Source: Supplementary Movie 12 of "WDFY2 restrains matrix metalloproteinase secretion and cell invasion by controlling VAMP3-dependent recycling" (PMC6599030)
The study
The authors use cultured human hTERT-RPE1 cells, and some cancer cell lines, to ask what WDFY2 does in endosomal sorting. MT1-MMP is a membrane-bound matrix metalloproteinase that is taken up by endocytosis and partly recycled to the plasma membrane.

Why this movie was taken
It compares living wild-type cells (left, labelled RPE1 (WT)) with CRISPR/Cas9 WDFY2 knockout cells (right, labelled WDFY2(-/-)), both transfected with pHluorin-MT1-MMP and shown in greyscale. pHluorin is pH-sensitive: it is quenched in acidic endosomes and fluoresces once a vesicle fuses with the plasma membrane, so the authors scored bright dots that appear and disappear within a few frames as exocytosis events. Imaging is TIRF, which shows the region next to the coverslip. Each panel has an enlarged inset at top right. One frame per second for 2 min; clock in min:s. Scale bars 10 µm, insets 1 µm.

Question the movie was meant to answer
Does the exocytosis of MT1-MMP differ between cells with and without WDFY2?

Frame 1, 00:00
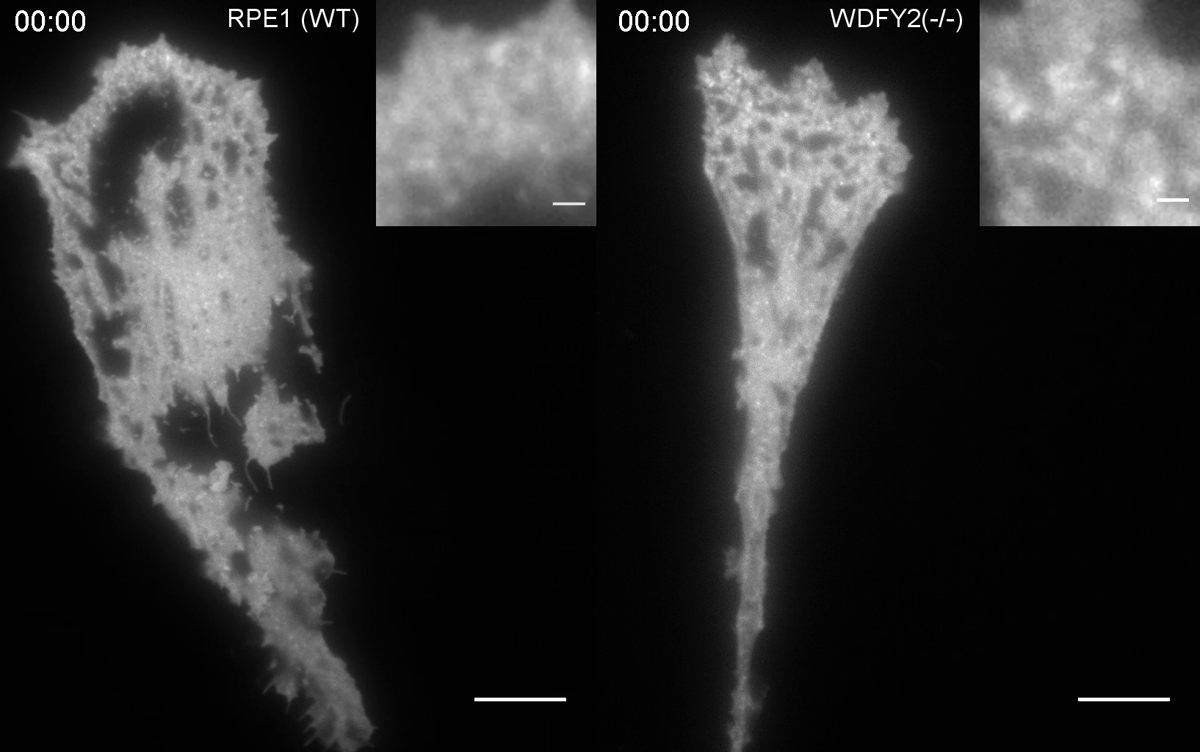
Both cells already hold a large pool of MT1-MMP on the membrane facing the coverslip, because pHluorin fluoresces at the neutral pH outside the cell and the whole attached underside is lit. MT1-MMP, a transmembrane protease that cuts extracellular matrix, does not stay there: cells internalise it, and endosomes either send it for degradation or return it in carriers that fuse with the plasma membrane. Inside an acidic carrier the tag is quenched; when a fusion pore opens, protons escape and the tag lights up, then the signal fades as the protein spreads through the membrane or is retrieved. The experiment asks whether losing WDFY2, an endosomal protein, changes how often this final step happens.

Both cells look polarised, with a broad end and a long, narrow tail, and the wild-type cell has thin fibres, probably retraction fibres, along its ragged edges. The dark gaps within each footprint are probably places where the ventral membrane arches out of the thin TIRF field, rather than areas lacking MT1-MMP. Small bright puncta dot both cells, but one frame cannot separate fresh fusions from stable clusters, clathrin-coated structures or membrane folds. Overall brightness also depends on transfection level, so only brief flashes over time can report exocytosis.

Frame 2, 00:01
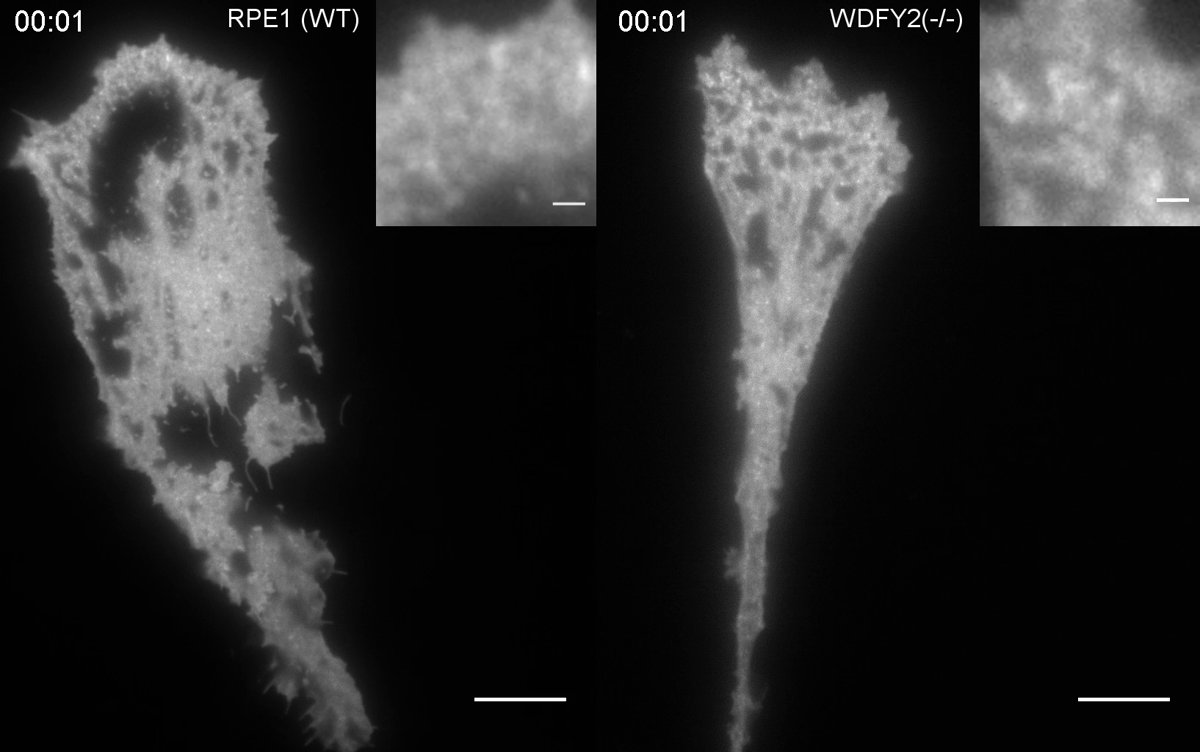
Neither cell shows a clear MT1-MMP fusion event in this second: no new dot stands out from the lit ventral membrane in either the wild-type or the knockout cell. Both footprints dim as a whole, by about 4% in the wild type and 7% in the knockout, so the softer look of the knockout cell's puncta fits weaker illumination or early bleaching better than many sites fading or being retrieved together.

The outlines, the wild-type cell's thin fibres and the dark gaps in both cells stay put. That supports reading the gaps as relatively stable membrane topography, and it gives a steady background against which a flash could be recognised. The surface pool probably keeps exchanging by diffusion and trafficking without altering this pattern. Membrane proteins typically diffuse a few tenths of a micrometre or more in a second, so a small carrier's contents could disperse between frames. One quiet second therefore says nothing about whether WDFY2 affects exocytosis rate.

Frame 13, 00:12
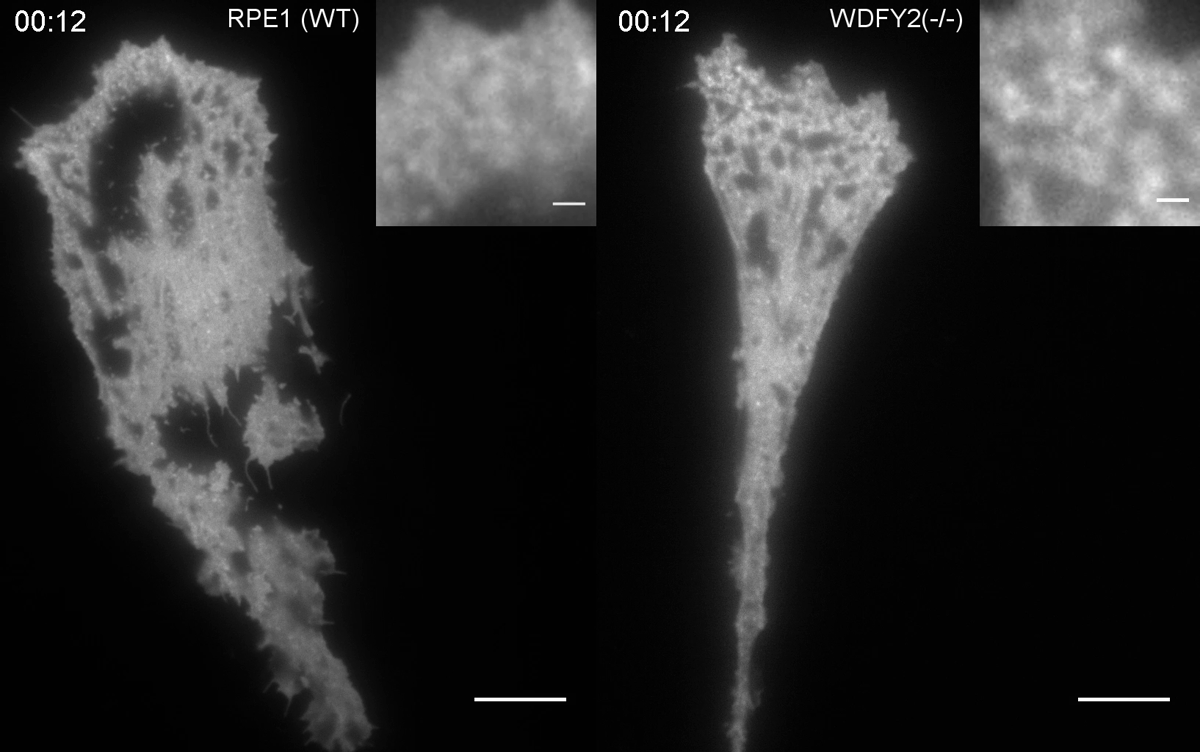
Both cells keep a steady MT1-MMP pool on the ventral membrane over these eleven seconds, and each gives a first delivery candidate. In the wild-type cell, a pHluorin dot lights up at 00:05 in the membrane beside the front-left rim of the large gap and is gone a second later, as expected if an acidic carrier opens and its protein disperses. In the knockout inset, a compact spot brightens at 00:11 near the front margin and is still present at 00:12. It could be another opening, but no fall has been seen yet.

Elsewhere in the knockout inset, the mesh of bright and dark patches rearranges. Small changes in membrane height or focus explain this as well as protein arriving would.

The edges move a little. The wild-type cell's left-hand corner draws in slightly beside a thin fibre, and the knockout cell puts out a fine spike at its broad end, probably through local actin turnover and adhesion release. The large gaps still look stable, but the fine mesh changes within seconds. The wild-type cell's slight dimming could be photobleaching, so it is not evidence of net MT1-MMP uptake.

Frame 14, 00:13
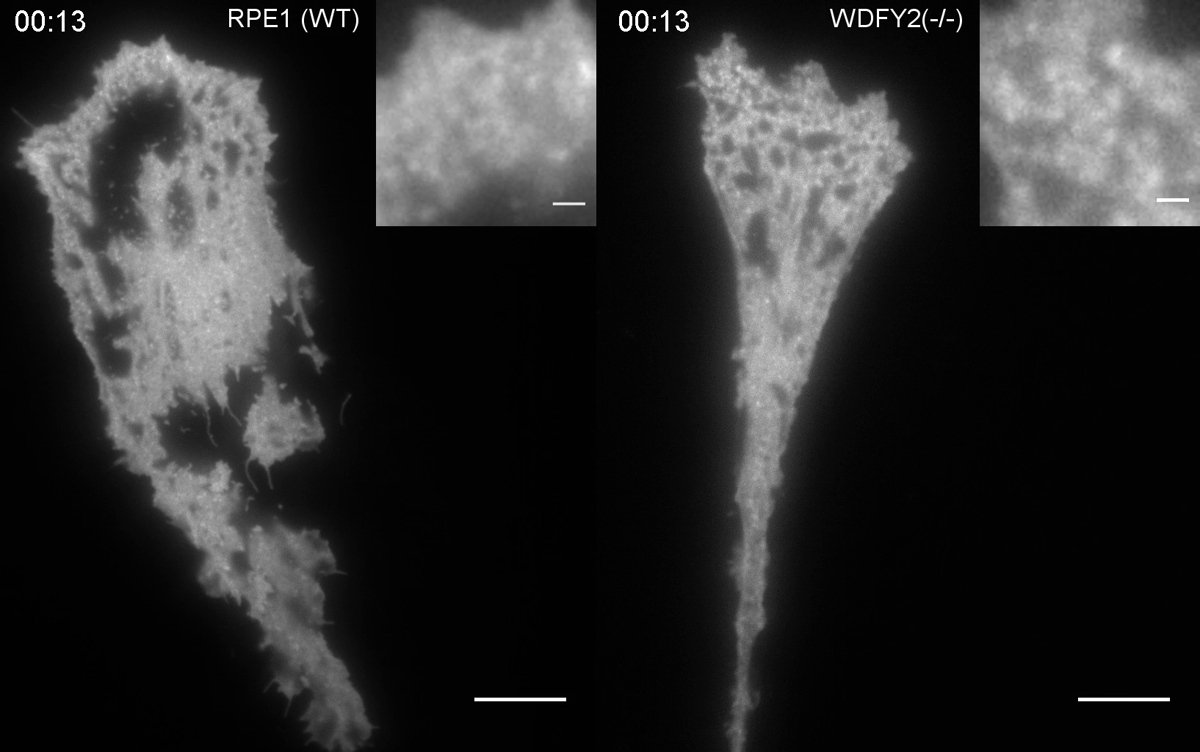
The wild-type cell brightens slightly across its whole ventral membrane in this one second, central sheet, isolated patch and tail together. Carrier fusion would add MT1-MMP at separate points, so a uniform rise more likely reflects a small change in TIRF illumination or focus. Bleached fluorophore does not recover this way, so my earlier suggestion of photobleaching for the dimming is weakened.

The wild-type membrane offers two weak candidates for local traffic: a spot looks brighter at the far edge of its inset, and a small punctum in the central sheet loses contrast. The first could be a carrier opening and the second its protein dispersing or being retrieved, but neither shows both a rise and a fall here, so I would not score either as exocytosis.

The knockout cell's footprint and large gaps hold, and its fine mesh shifts only subtly, with no distinct flash. This second does not separate the genotypes.

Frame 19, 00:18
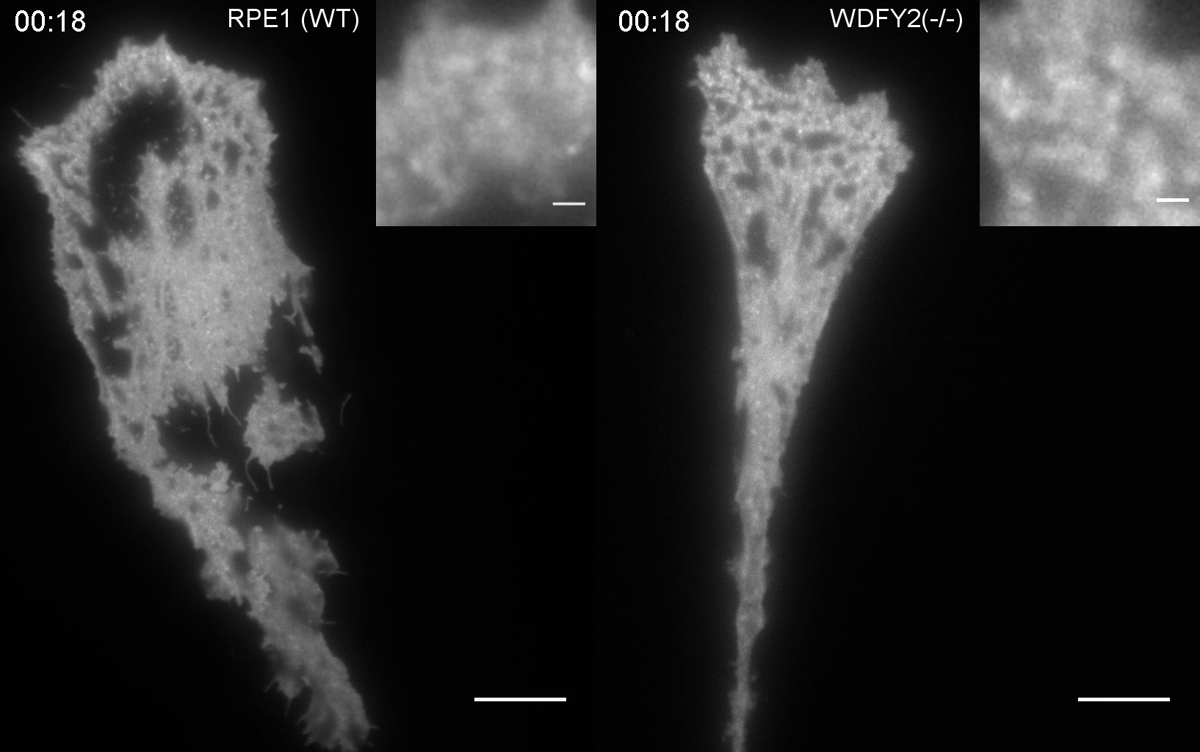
The wild-type cell gathers MT1-MMP at a small site on the front rim of the large gap. The spot I flagged at 00:13 near the side of its inset becomes compact by 00:15 and is almost as strong at 00:18. A carrier that opens and empties should fade within a second or two, so this quick rise followed by a plateau fits a cluster, a coated structure or a fused carrier that keeps its cargo. In other cells, transmembrane cargo can leave a fused carrier at once or slowly (PMC5525284), so fusion is not excluded, but I would not score this as a brief event.

The knockout cell gives two signals. A dot at the edge of a dark gap near one side of its broad end appears at 00:15 and lasts one to two seconds, a modest delivery candidate beside a boundary that could also shift. In one corner of its inset, another spot stands out at 00:16 and stays close to that strength to 00:18, so it is more likely a cluster or a membrane contact.

Both footprints otherwise hold. One modest candidate cannot establish a difference in rate.

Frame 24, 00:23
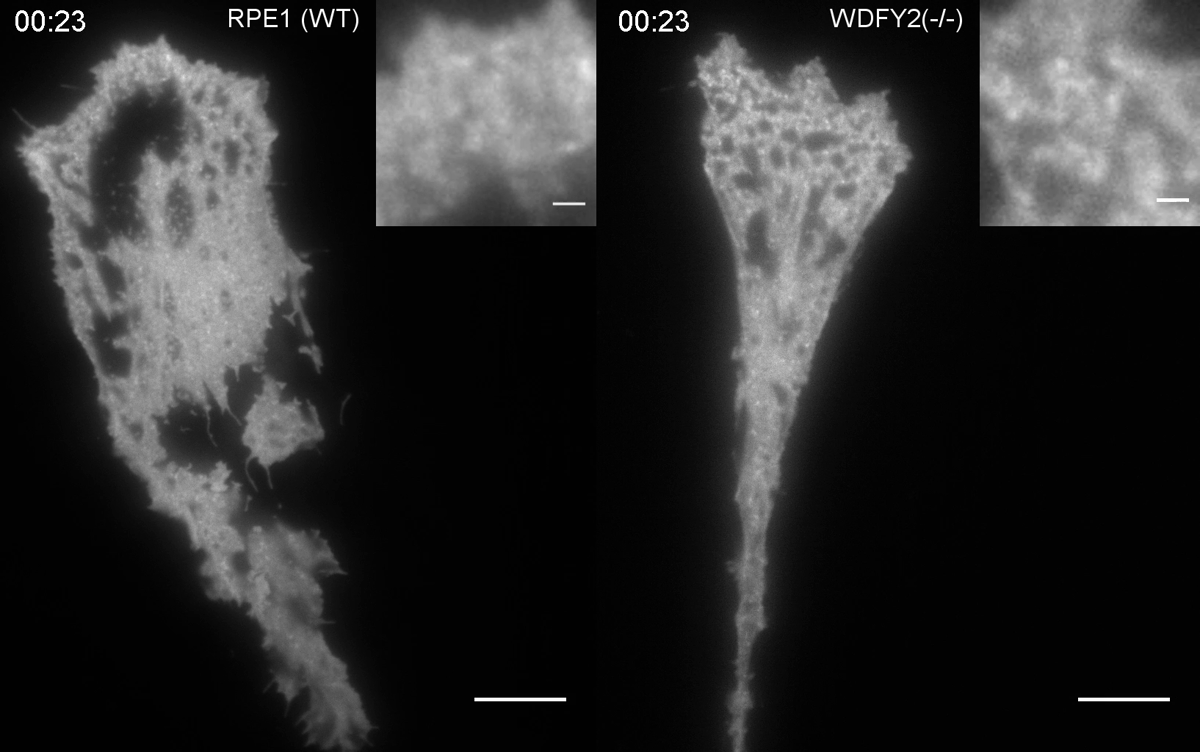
The wild-type cell gives a brief MT1-MMP delivery candidate in the strip of membrane beside the large gap: a dot lights up at 00:19 and is gone a second later, which fits a carrier opening and its protein dispersing. The spot on the gap's front rim is still there at 00:23, eight to ten seconds after it appeared. Free diffusion from an open carrier would normally erase it sooner, so that protein is probably held in a cluster or coated structure, or the carrier has not fully collapsed.

The knockout cell's ventral mesh looks more sharply defined from 00:19 on. The contrast rises across the whole cell in a single second, so most of the change is better focus rather than protein moving. Within this, bright patches in its inset join into a curved ridge, and a dot on a dark gap's rim shows at 00:21 but shifts along the rim instead of vanishing. Small height changes or moving membrane explain these better than carriers opening.

A faint, thin process touches down along the wild-type cell's side, ahead of the notch, at about 00:22, and a fine spike lies beside the knockout cell's broad end. Both are probably actin-based. Neither cell yet shows a measurable difference in delivery.

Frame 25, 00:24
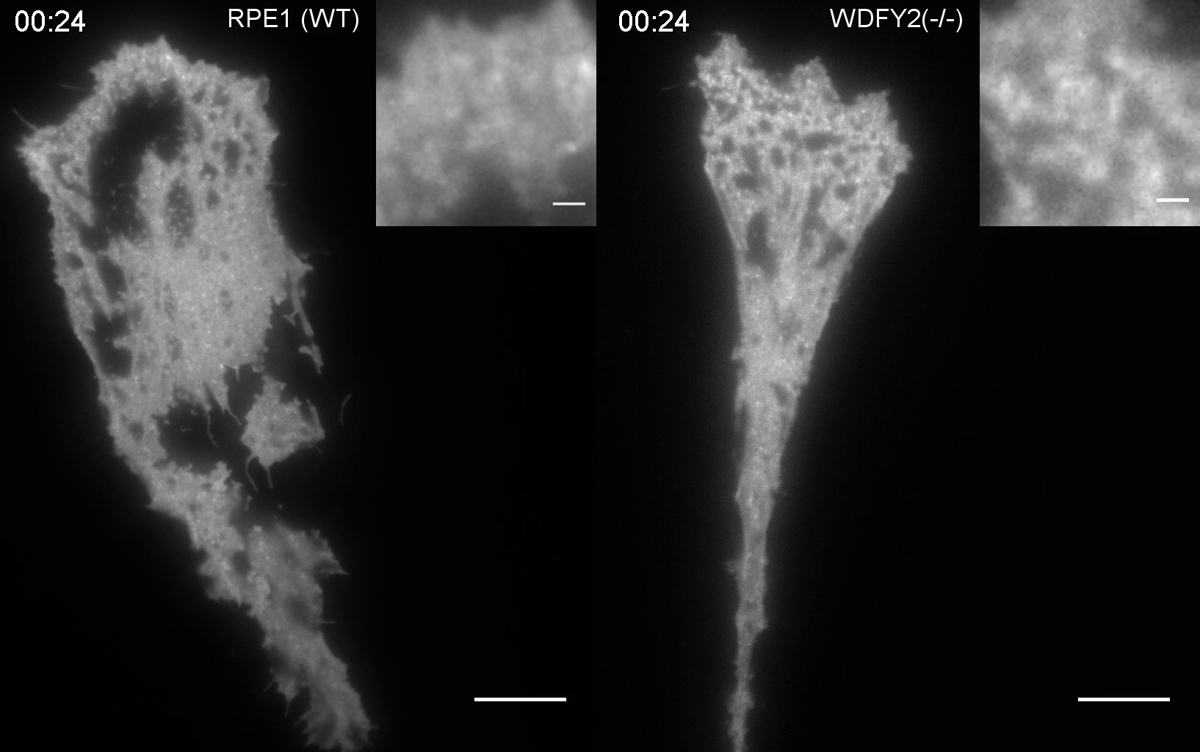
The wild-type cell probably delivers MT1-MMP to its surface in this second. At the rear edge of the central sheet, beside the dark space that separates it from the isolated patch, a compact pHluorin dot appears at 00:24 where the membrane was even at 00:23, about a quarter brighter than its surroundings. A sudden rise at one small site in a flat, still region is what an opening fusion pore should give, because an acidic carrier lights up as its protons escape. Membrane settling is a weaker explanation here, as the nearby edge does not move. Its fall has yet to be seen.

The knockout cell mainly makes another small adjustment of its mesh. In its inset, a patch that was already bright at 00:23 becomes rounder while a neighbouring short streak loses contrast. Because the patch was there beforehand, it is more likely a membrane contact or a cluster whose surroundings shifted than a carrier that has just opened. The wild-type cell keeps the spot on the gap's front rim. One probable event does not tell us about WDFY2.

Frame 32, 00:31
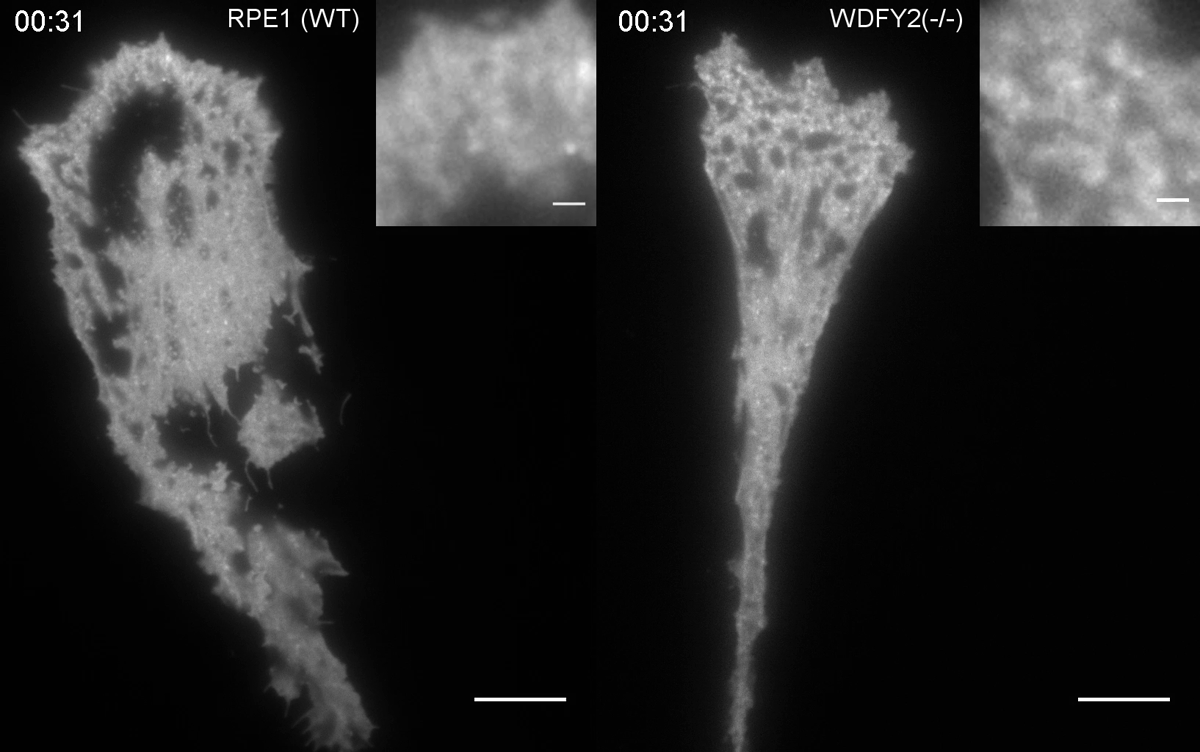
Both cells now give brief MT1-MMP delivery candidates. In the wild-type cell, the dot of 00:24 is faint at 00:25 and gone by 00:26, the fall that fusion and spreading predict. A dot beside the front-left rim of the large gap then lasts only one second at 00:30, and at 00:31 a new dot stands out in the central sheet. In the knockout cell, a spot appears abruptly at 00:26 in the broad end, just in front of a dark gap, stays bright to 00:30 and fades by 00:31. Five seconds is long for free spreading, so the carrier may have released its cargo slowly, or a membrane fold may have touched down.

The wild-type cell also gathers MT1-MMP slowly at a second site on the front rim of the large gap, about 3 µm from the first. This spot strengthens gradually from about 00:20 to 00:31, which fits a cluster or coated structure, or membrane settling closer to the coverslip, better than a pore opening.

From about 00:29, a faint sliver of membrane appears just ahead of the front margin and the edge looks fuller by 00:31, probably an actin-driven ruffle touching down. A few events in each cell are too few to compare rates.

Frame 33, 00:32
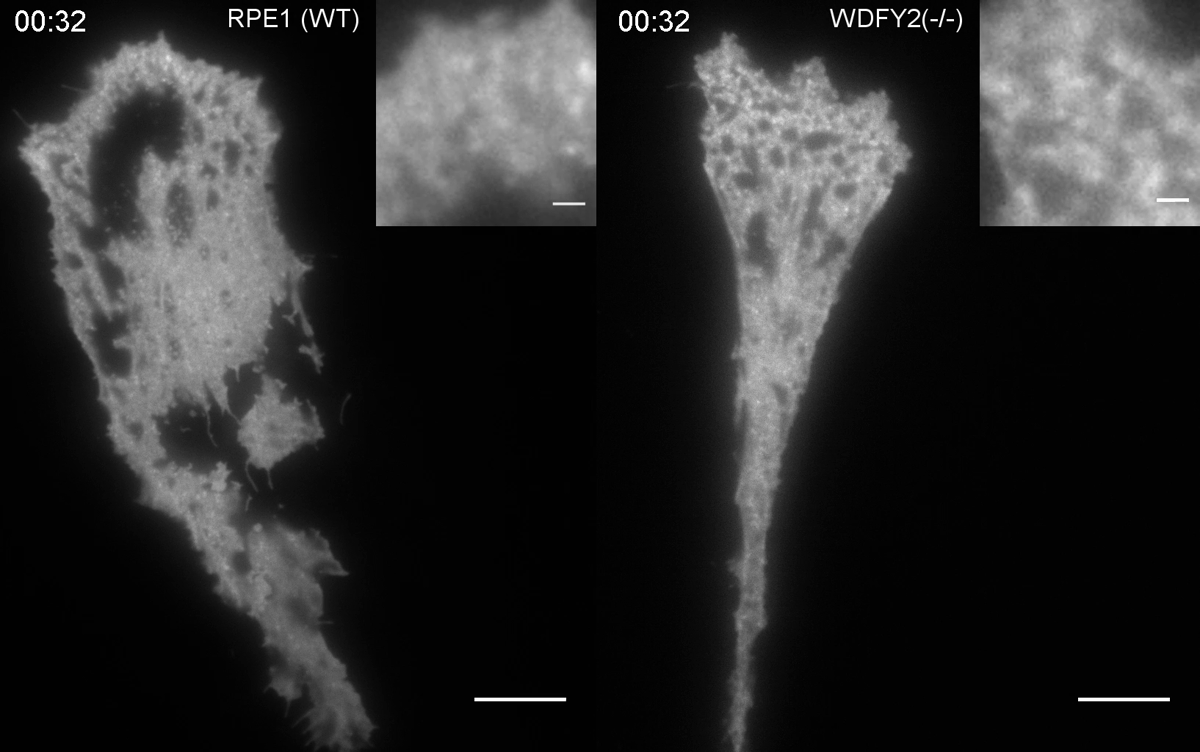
The wild-type cell completes a probable MT1-MMP fusion in this second: the dot that appeared in the central sheet at 00:31 has already vanished into the surrounding membrane. A rise and fall within two seconds, at a point in a flat part of the sheet, fits a pore opening and its protein dispersing.

Many other puncta lose contrast at the same moment, including the spots on the front rim of the large gap. The whole cell dims by about 6% while its fine detail keeps the same relative sharpness, so this shared softening is a dip in illumination rather than carriers emptying together. It is too small to erase the central dot on its own.

The larger architecture holds: the wild-type cell's gaps, thin fibres and isolated patch stay in place, so nothing suggests that the cell has detached or taken up its surface pool wholesale. The knockout cell keeps its footprint, while its mesh shifts slightly without an isolated flash. One event in one second gives no basis for comparing delivery between genotypes.

